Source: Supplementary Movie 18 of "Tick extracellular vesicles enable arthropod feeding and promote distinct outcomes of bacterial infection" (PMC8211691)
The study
The authors purify extracellular vesicles from tick cell lines, salivary glands and saliva, and test what they do in tick feeding and bacterial infection of mammals. One part asks whether microbes living in tick cells affect vesicle release.

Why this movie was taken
It is a nanoparticle tracking recording (NanoSight) of vesicles purified from Amblyomma americanum AAE2 tick cells infected with the intracellular bacterium Ehrlichia chaffeensis (50 bacteria per cell, 18 h at 34 °C, vesicle-free medium). The medium was cleared by centrifugation, passed through a 0.22 µm filter and ultracentrifuged; the pellet was resuspended in PBS. No cells are filmed. The method records light scattered by particles in liquid and uses their motion to estimate size and concentration. Single greyscale panel; no fluorescent marker is described. A separate movie shows vesicles from uninfected AAE2 cells. No clock or scale bar is visible, and frame interval and scale are not given.

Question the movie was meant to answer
What are the number and size of the vesicles recovered from infected cells, for comparison with uninfected cells?

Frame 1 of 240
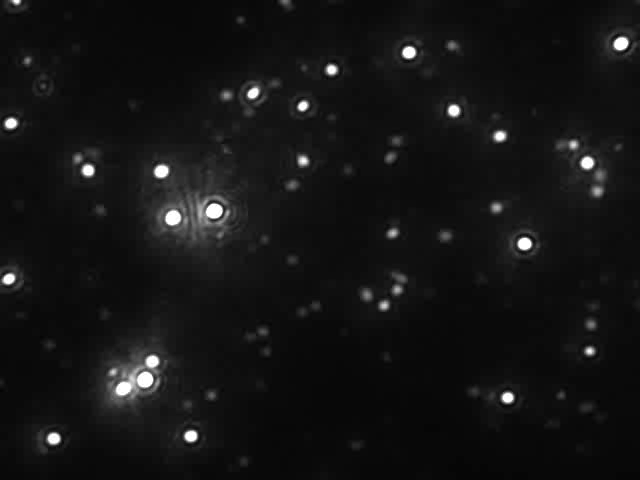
These particles are probably mostly extracellular vesicles that AAE2 tick cells shed into their medium, now suspended in PBS away from the cells. In animal cells generally, such vesicles arise in two ways: multivesicular endosomes fuse with the plasma membrane and release exosomes, or the plasma membrane itself buds outward. Both kinds can carry protein, lipid and RNA to other cells. Ehrlichia chaffeensis grows inside a membrane-bound vacuole with endosomal features, so infection could plausibly alter vesicle output. The recording tests that by counting particles and sizing them from Brownian motion, in which smaller vesicles diffuse faster.

The preparation is mostly dispersed and heterogeneous: a couple of dozen strong scatterers lie among many faint ones. Scattering rises steeply with diameter, so the bright particles are probably larger vesicles or small aggregates, though depth in the beam also matters and spot width is not vesicle width. A few bright particles sit close together, and a single frame cannot separate aggregation from chance overlap; the fringes between one pair are optical interference, not a membrane bridge. Filtration should remove intact cells and most bacteria, but scatter alone cannot distinguish vesicles from protein aggregates or bacterial fragments. Any effect of infection requires the uninfected comparison.

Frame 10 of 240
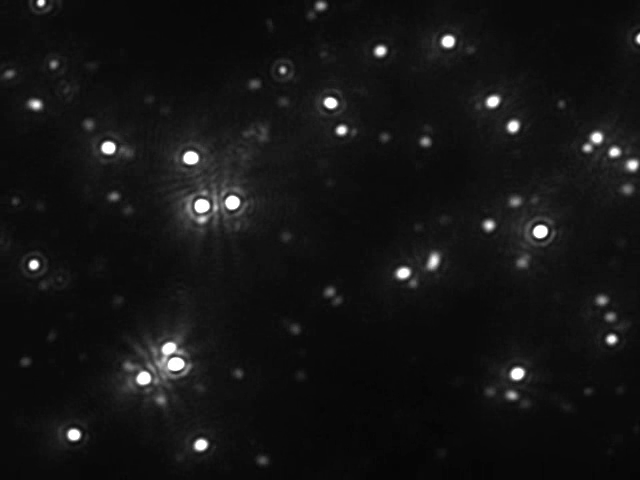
The vesicles are being carried passively through the PBS, and each adds its own random diffusion to that flow. Nearly all the bright particles shift the same way, toward the right and slightly upward, which indicates bulk fluid drift, probably from convection or sample flow. Their steps still differ, and one near the lower edge moves down against the trend. Only this individual part reflects Brownian motion, so drift must be subtracted before sizing.

The close trio now looks less like a fixed aggregate: its members change spacing and angle, and two move clearly apart. The brightest pair comes closer without visibly joining. Loose or brief contacts remain possible, and any single spot could still be a small cluster.

One bright particle in the upper field fades to a faint ringed spot, then partly recovers, so it probably moved in depth rather than lysed. Brightness is therefore an unreliable guide to vesicle size. Nothing here yet distinguishes infected-cell vesicles from uninfected ones.

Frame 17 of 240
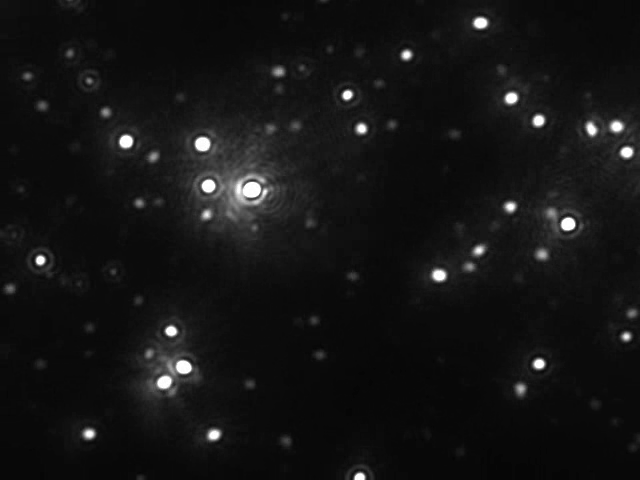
The vesicles continue to disperse as independent particles, with no sign that they bind or fuse. The brightest pair, which had drawn together, now opens to about one and a half times its spacing. In the lower trio the partners change: the uppermost particle leaves its close neighbour while the third moves in. Such exchange fits separate random walks, perhaps at different depths, rather than one rigid cluster.

The right-hand member of the bright pair brightens, dims and brightens again within a few frames, too reversibly for growth or lysis. It may be an irregular particle or small aggregate tumbling in the beam, or it may be shifting in depth; interference from neighbours could add to the effect.

Bulk flow continues rightward and mostly upward, but particles on the left generally travel less far than those on the right, so one uniform drift correction may be imperfect. Some particles leave on the right as another enters at the lower edge. This turnover reflects transport, not vesicle release, and a concentration estimate needs averaging over many frames.

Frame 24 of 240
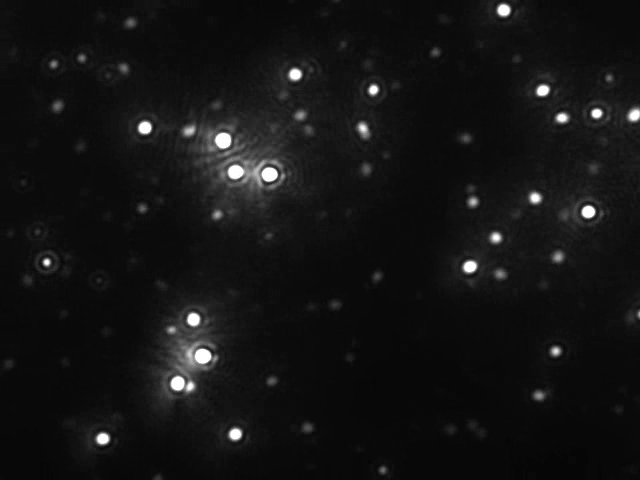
The vesicles keep diffusing independently while the fluid carries them, and the close groups reshuffle again without any sign of binding. The brightest pair drifts slightly wider, then closes to about four-fifths of its starting spacing, while the particle above also moves nearer. In the lower group the two closest members separate by about half again, and a faint particle becomes clearer beside one of them. These particles may lie at different depths, so proximity alone is not evidence of aggregation.

Brownian motion now shows plainly between neighbours: in the upper middle, one particle barely advances while another close by moves several times farther. Their unequal steps could reflect different sizes, but chance gives the same result over so few frames, so sizing needs longer tracks.

The lower group's brightest particle dims for one frame and recovers, so flicker is not peculiar to the pair. A bright particle at the lower edge fades only in the last two frames, too late to tell a similar flicker from diffusion out of focus.

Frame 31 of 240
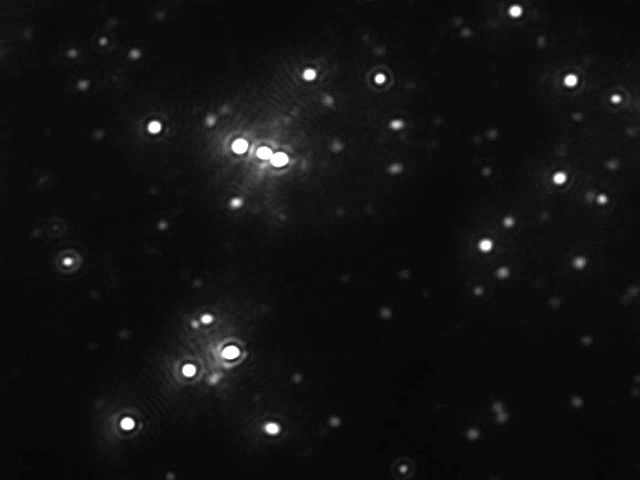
The two brightest particles have diffused close enough for their spots to touch, the first approach here that could be real contact. Their spacing falls steadily to well under half, then holds near that minimum for the last few frames and reopens slightly. The two spots remain distinct, so fusion is not shown. A loose doublet and two particles overlapping at different depths both remain possible; shared movement over a longer track would favour binding. The third particle approaches too, giving a row of three.

The lower group instead reshuffles: the faint partner of its lower-left member drifts away, while another faint particle nears its uppermost member, as expected of independent diffusion.

Two bright particles in the right half fade and stay faint, probably by leaving focus, while another exits at the right edge.

Some lower-left particles now move farther than several on the right, against the left-to-right drift gradient. A particle's random step per frame is about as large as the drift itself, so individual particles over a few frames can neither establish nor exclude a weak gradient.

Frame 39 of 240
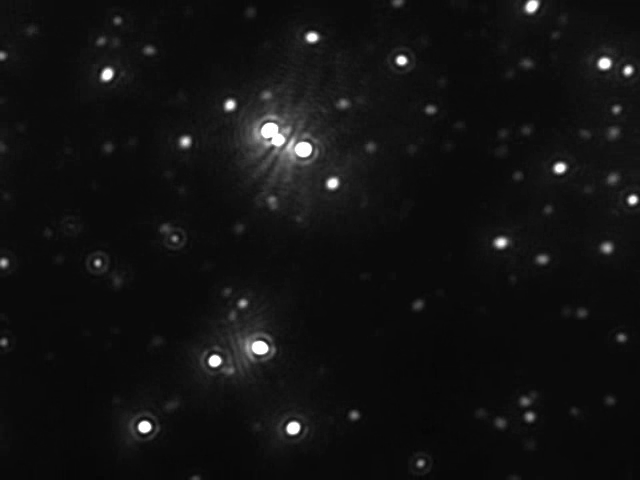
The doublet that looked possible earlier comes apart, so this vesicle contact was a passing encounter or an overlap at different depths. The touching pair overlaps most tightly early in the interval and reopens a little. The middle particle of the row then leaves its right-hand partner and comes up against the left-hand one. All three remain distinct, which argues against fusion or lasting adhesion, though a brief weak contact cannot be excluded. The new touching pair deserves the same caution.

Vesicles are also exchanging through the depth of the beam. Below and to the right of the trio, a particle emerges from near invisibility and becomes bright over several frames, while the uppermost member of the lower group and a strong scatterer left of the trio fade. Gradual changes in both directions fit movement through focus, not growth or lysis.

New particles enter at the left edge with the rightward drift, yet one bright particle on the right makes almost no rightward progress. Chance Brownian steps probably offset the flow there, or the flow is locally slower.

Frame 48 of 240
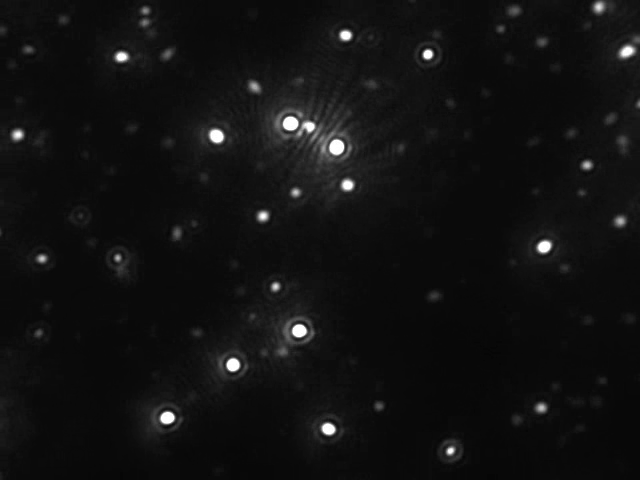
The second touching pair also separates, so no vesicle contact seen so far has lasted. For most of the interval its two members travel together, the smaller spot swinging from below-right to directly right of the larger and nearly merging with it. A dark gap then opens within the last few frames. The pivot could mean brief weak adhesion, but two independent random walks at different depths would look the same. Both particles remain after the overlap, which rules out fusion. The lower group's two brightest members also drift apart, to about one and a half times their spacing.

Below the trio, one particle climbs steadily from barely visible to bright, as expected for movement into focus. A ringed particle farther left instead fades, recovers and fades again within a few frames. Tumbling of an irregular particle or interference probably contributes there, since one smooth passage through focus would not reverse so often.

Rightward drift carries other particles out at the right edge, with individual steps still unequal.

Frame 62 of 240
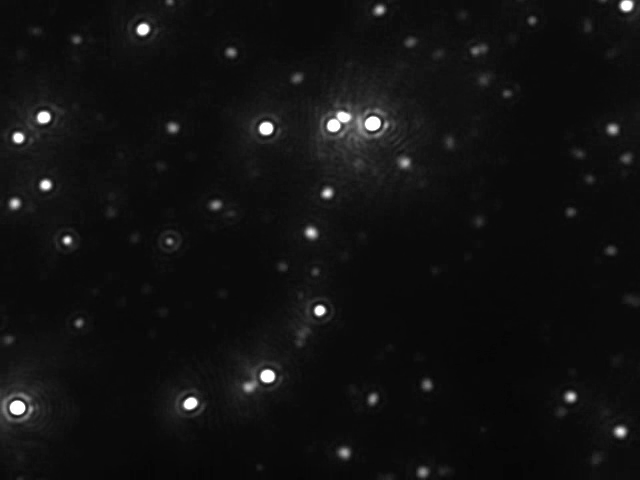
The trio's middle vesicle has swapped neighbours and come back, which weakens the case for specific adhesion. It leaves the left-hand particle, sits closer to the right-hand one midway through, then returns until its spot merges with the left-hand one. By the last frame it is distinct again on that particle's upper right, so this is not fusion. Its repeated visits could reflect weak attraction, but random steps within a crowded patch, or passage at another depth, explain them as well. In the lower group, a faint particle brightens as it nears the middle bright member, another possible chance overlap.

Flow brings in several new scatterers at the left edge, including one very strong one that may be a large vesicle or aggregate. Meanwhile bright particles on the right and near the lower edge fade and stay faint, probably leaving focus or the brightest part of the beam. The detected population is therefore changing by transport, so a single-frame count would misstate concentration.

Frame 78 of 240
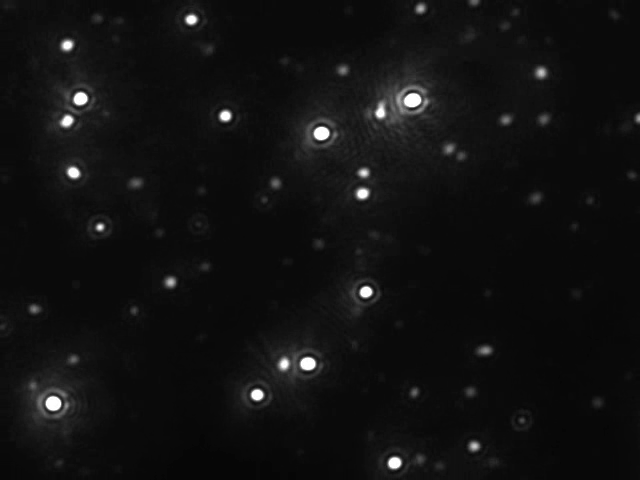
Two vesicles of the trio now stay together longer than in the earlier contacts, which makes a loose doublet more plausible. The left and middle particles travel as a pair throughout: the middle one swings from upper right to right of its partner, and by the end the two spots merge into one elongated, vertical shape. Their spacing still roughly doubles and halves along the way, so a rigid link is unlikely. Shared flow plus chance diffusion, or overlap in depth, remains possible. A true doublet would diffuse as one larger particle and bias sizing. The brightest member, by contrast, nears the pair and then pulls away.

Independent diffusion dominates elsewhere. Just below, two particles first spread slightly, then close to about half their starting spacing without merging. The bright particle left of the trio sinks slightly against the upward drift, and the lower group's left member outpaces its neighbours. At the left, one particle brightens steadily while another fades away, fitting continued exchange through focus.

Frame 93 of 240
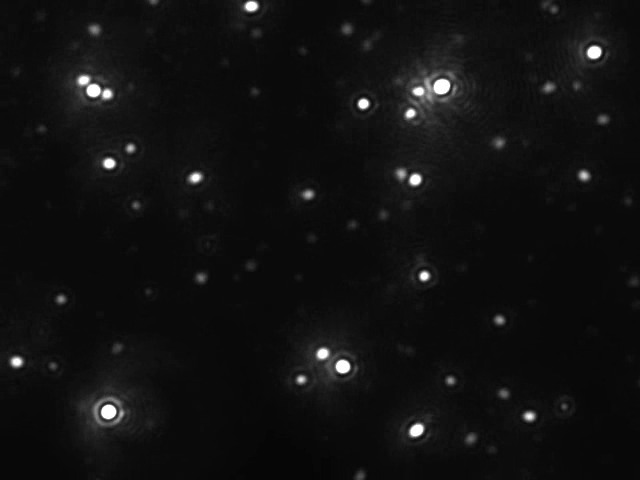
The doublet that seemed more plausible in the last interval opens early here, so lasting vesicle adhesion again looks unlikely. Its merged spots separate within a few frames and stay at more than double their starting spacing. The upper one ends against the brightest particle, while the lower one stays clear. All three remain distinct, which shows partner exchange rather than fusion, although brief weak contact or overlap in depth would look similar.

The pair below first spreads by about half, then closes and rotates from stacked to nearly side by side, as independent diffusion within shared flow would allow. Near the left edge, two particles meet and a third appears beside them late on. It probably came into focus or was hidden in the glare; this need not be aggregation.

In the lower group the left member fades late, while a particle at the upper right brightens, fitting opposite movements through focus. The strong scatterer at lower left drifts right but sinks slightly against the mostly upward flow.

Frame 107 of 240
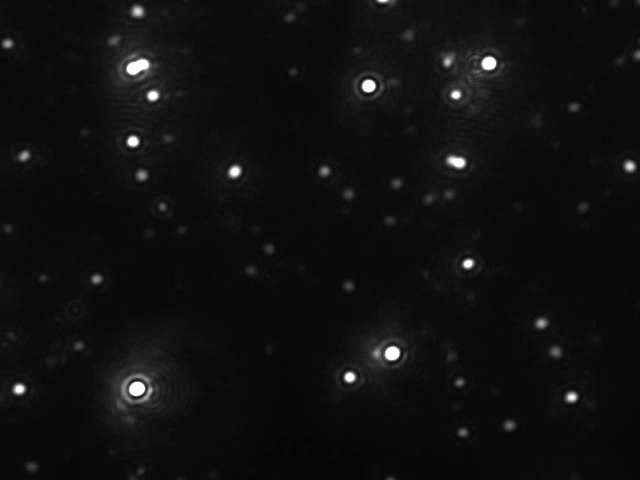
The vesicles keep changing partners by diffusion, but a touching pair at the upper left is now the best candidate for a loose doublet. The three particles there first merge into one elongated shape. One then leaves below, while the other two stay in contact through most of the interval and swing from side by side to stacked to diagonal. They travel right together, as a rotating doublet would, though shared drift with overlap in depth could look alike; earlier contacts of this kind all opened.

The trio instead loosens: the brightest particle pulls well ahead, and its upper neighbour fades. The pair below it spreads to nearly double its spacing, then closes until the two spots join, which is not evidence of fusion.

The bright particle left of the trio hardly advances while its neighbours are carried far right. Its lag is about three times the typical random-walk spread for this many frames, so it is rare but not impossible for one of many particles; locally slower flow at another depth is the alternative. The strong lower-left scatterer now rises with the flow, so its earlier sinking was probably not sedimentation. A bright particle near the lower edge dims abruptly and stays faint, probably leaving focus.

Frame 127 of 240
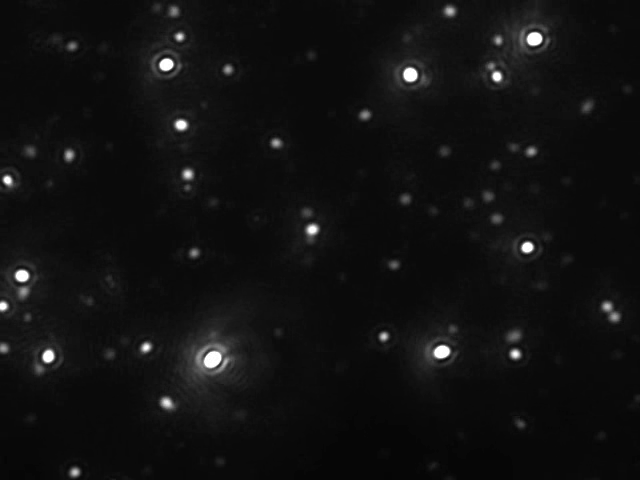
The best candidate doublet also comes apart, so no vesicle contact in this preparation has yet proved lasting. At the upper left the touching spots separate within a few frames and end about two and a half times as far apart. The joined pair below the trio rotates, opens and fades together, probably leaving focus. At the right edge two particles merge for much of the interval, then reappear as two neighbouring spots: overlap or brief contact, not fusion.

The bright particle left of the trio, slow before, lags at first but then outpaces the trio's brightest member, and overall they travel nearly equally far. That weakens my suggestion of locally slower flow and favours random steps. The strong lower-left scatterer advances about 1.4 times as far as the average drift. It also jitters about as much as other bright particles, so random steps can account for its lead, and its glare does not mark it as much larger in hydrodynamic terms.

Among faint particles near the centre, one brightens markedly and stays bright, probably moving into focus, though clustering cannot be excluded.

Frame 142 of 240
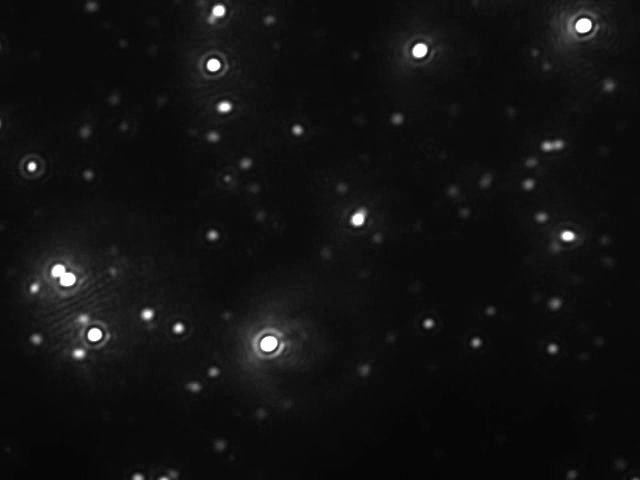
A new close vesicle contact forms near the left edge as another apparent single particle proves to be two. At the left, a faint lower neighbour brightens steadily as it swings to the bright particle's lower right, probably rising into focus; only at the end do the two spots touch. Given that no earlier contact has proved lasting, chance overlap remains as likely as adhesion.

Below and left of the strongest scatterer, a slightly elongated spot splits into two that stay separate. They were overlapping or loosely attached, which shows how a tracker could count two vesicles as one larger particle. The joined pair at the right edge leaves the field still close together, so its binding stays unresolved.

The strongest scatterer again outruns the average drift, by about 1.4 times, while a bright particle in the upper middle gains little rightward as it rises. The first lead lies well within the spread that random steps produce over this many frames, so neither particle maps the flow by itself. The bright particle of the lower right fades markedly late on, probably leaving focus.

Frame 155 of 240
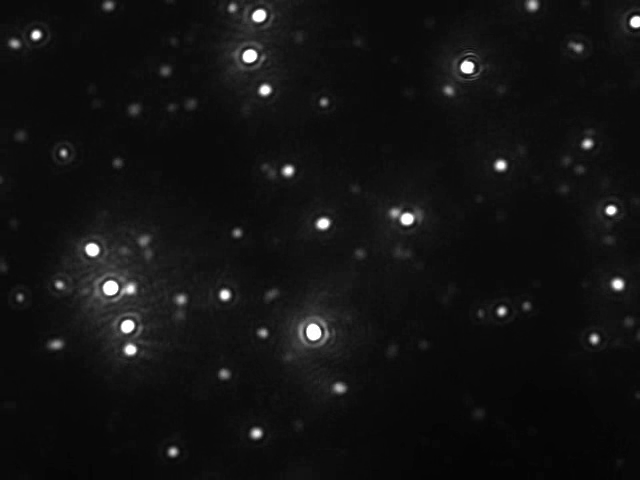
The new contact at the left edge also fails to last: the two bright vesicles tighten briefly, then separate steadily and end more than three times as far apart as they began. Independent diffusion within shared flow explains this better than stable adhesion.

Just below, a fainter particle exchanges partners. It leaves the lower bright vesicle, passes between the neighbours and brightens beside the middle one. Another companion swings from lower left to directly beneath the lower bright vesicle at nearly unchanged final spacing, so this is the pair to follow, though it dims and recovers on the way as if shifting in depth.

Near the centre, a slightly elongated spot resolves into a bright particle and a faint neighbour, again showing how overlap could inflate apparent size. Two barely visible particles nearby, one on either side of it, become bright and stay so, probably by entering focus. The strongest scatterer now drifts at an ordinary pace, further weakening the case for locally faster flow.

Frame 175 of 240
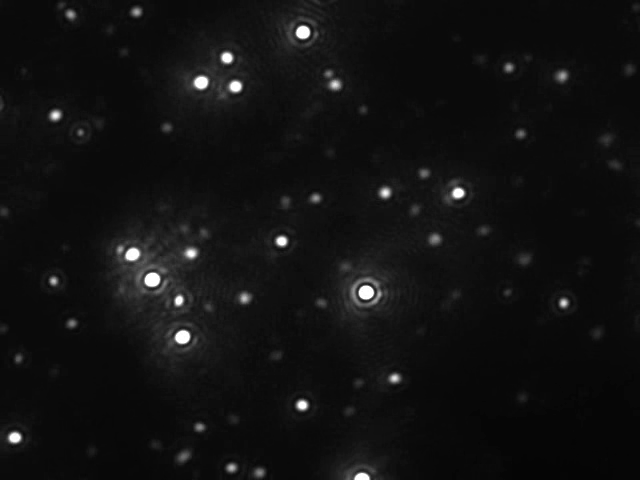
The pair I singled out as the one to follow also fails to show lasting attachment. In the lower-left cluster the two vesicles stay close at first, then part until their spacing has doubled, while the upper one dims and the lower one brightens; by the end they have closed again to about one and a half times their starting distance. Their identities could have been exchanged during this step, but the gap persists either way. The middle bright particle's faint neighbour leaves it, nears that dimmed vesicle, then moves off again: more partner exchange, as independent diffusion predicts. A small companion touches the uppermost bright particle, opens slightly and returns; its attachment is unresolved.

At the upper left, three faint particles brighten into a close triangle, though one dims briefly on the way. They probably came into focus; closeness alone does not make them an aggregate. A bright particle at the upper right fades steadily to faint, the opposite change. Flow carries one bright particle out at the top and brings others in at the left and lower edges, so the sampled population keeps changing.

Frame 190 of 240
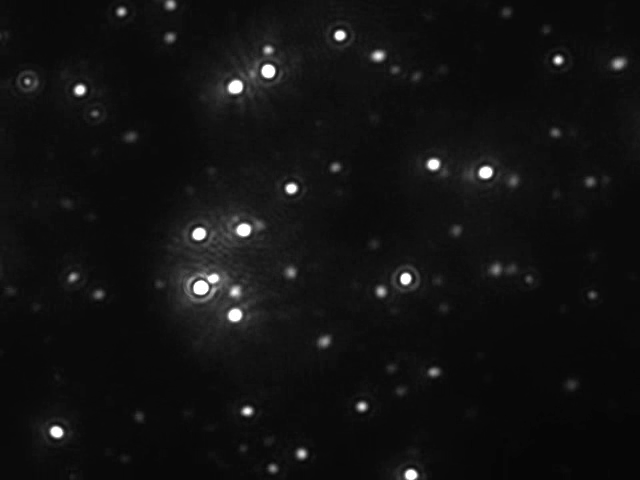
The vesicles make two new close approaches, and neither shows fusion. At the upper left, the triangle's two lower members close until their spots touch, then reopen to about their starting spacing, while the third fades; this argues against a stable aggregate. In the lower-left cluster, the dimmed vesicle leaves its former lower partner and meets the middle bright one. It stays touching as it swings from lower right to upper right, nearly merging before a distinct spot re-emerges. Brief weak adhesion is possible, but crossing at another depth within shared flow looks alike. The small companion left unresolved at the cluster's uppermost bright vesicle drifts off and fades, weakening the case for attachment.

The strongest scatterer, followed since it entered at the lower left and now near the centre, loses its glare over several frames, with one brief partial recovery, and ends as an ordinary ringed spot. No fragments appear, so it probably left the best-focused or best-lit depth rather than lysing. The cluster's upper-right member instead brightens and stays bright, the opposite change. Diffusion, not brightness, must therefore supply the size estimate.

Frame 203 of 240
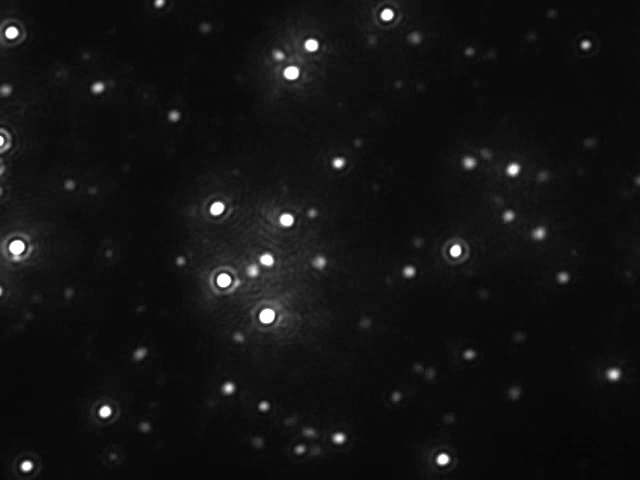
The vesicle contact in the lower-left cluster also opens, so adhesion again proves short-lived or was only overlap in depth. A second small particle appears beside the touching one, probably from the glare or another depth, and both move off the bright middle vesicle. One then merges into an elongated spot with the neighbour on the right before separate spots return. Their crossing makes identities uncertain, a tracking error that could distort size estimates, but nothing shows fusion.

The whole cluster loosens within the flow: its upper pair spreads by more than half, and its lowest member falls behind the upward drift. Above it, the faint third particle leaves the right bright vesicle for the left one while that pair keeps nearly the same spacing, another partner exchange expected of independent diffusion.

Flow brings a very strong scatterer in at the left edge, possibly a large vesicle or aggregate. At the lower right, a faint particle brightens steadily and stays bright, fitting entry into focus.

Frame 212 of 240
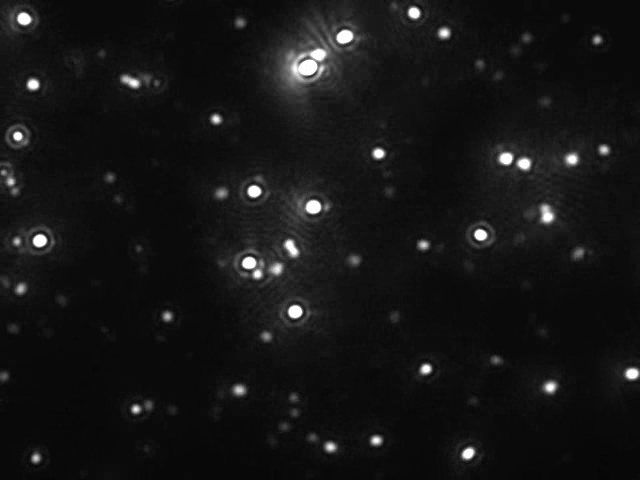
The vesicles form several close contacts at once, but none has persisted long enough to indicate binding. On the right, two bright particles close steadily to less than half their spacing, while two fainter ones below meet and overlap only in the last frames. Three more apparent contacts appear late: a spot in the lower-left cluster and one at the upper left each become elongated, probably as a second particle crosses or comes into focus, and the upper triangle's small member swings across the top of its lower partner until their spots touch. Meanwhile that triangle's two bright members spread by nearly half, so the group is not moving as one rigid aggregate.

The lower of those two flares, dims, then flares again, too reversibly for growth or lysis. Tumbling of an irregular particle, movement in depth or interference with its neighbour could explain it.

Beside the closing pair a faint particle brightens and stays bright, as does one at the lower right, fitting entry into focus. Counting overlapping spots singly would lower apparent concentration and could bias size.

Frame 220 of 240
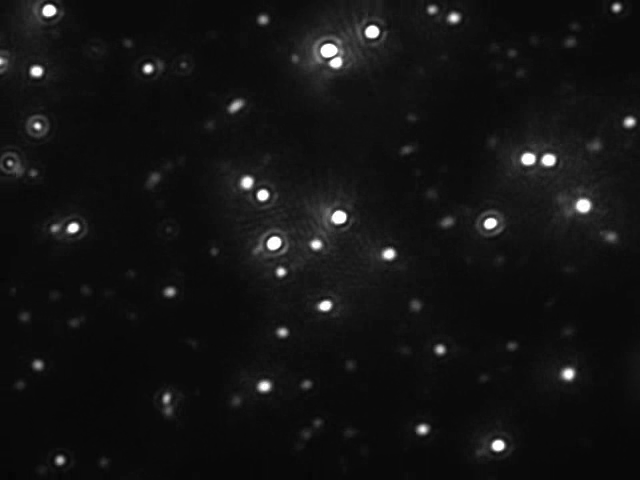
The vesicles pass and re-separate as the flow carries them, and again nothing shows lasting adhesion or fusion. In the upper triangle, the small member that had touched its lower partner merges into its glare, then re-emerges at its lower right. That fits rolling around it in brief weak contact, or simply crossing at another depth. The closing pair on the right spreads by about half, then returns near its starting spacing. The two fainter particles below it overlap, separate briefly and end as one brighter spot, so their contact is unresolved.

The elongated spots in the lower-left cluster and at the upper left become rounder as companions vanish, yet a round particle below the latter turns oblong only in the last frame, alongside similarly tilted faint spots. Motion during exposure or optics probably contributes, so my earlier reading of elongation as a second particle was not secure.

At the cluster's upper left a faint particle brightens, while one in the upper middle and one beside the right pair fade, fitting continued exchange through focus.

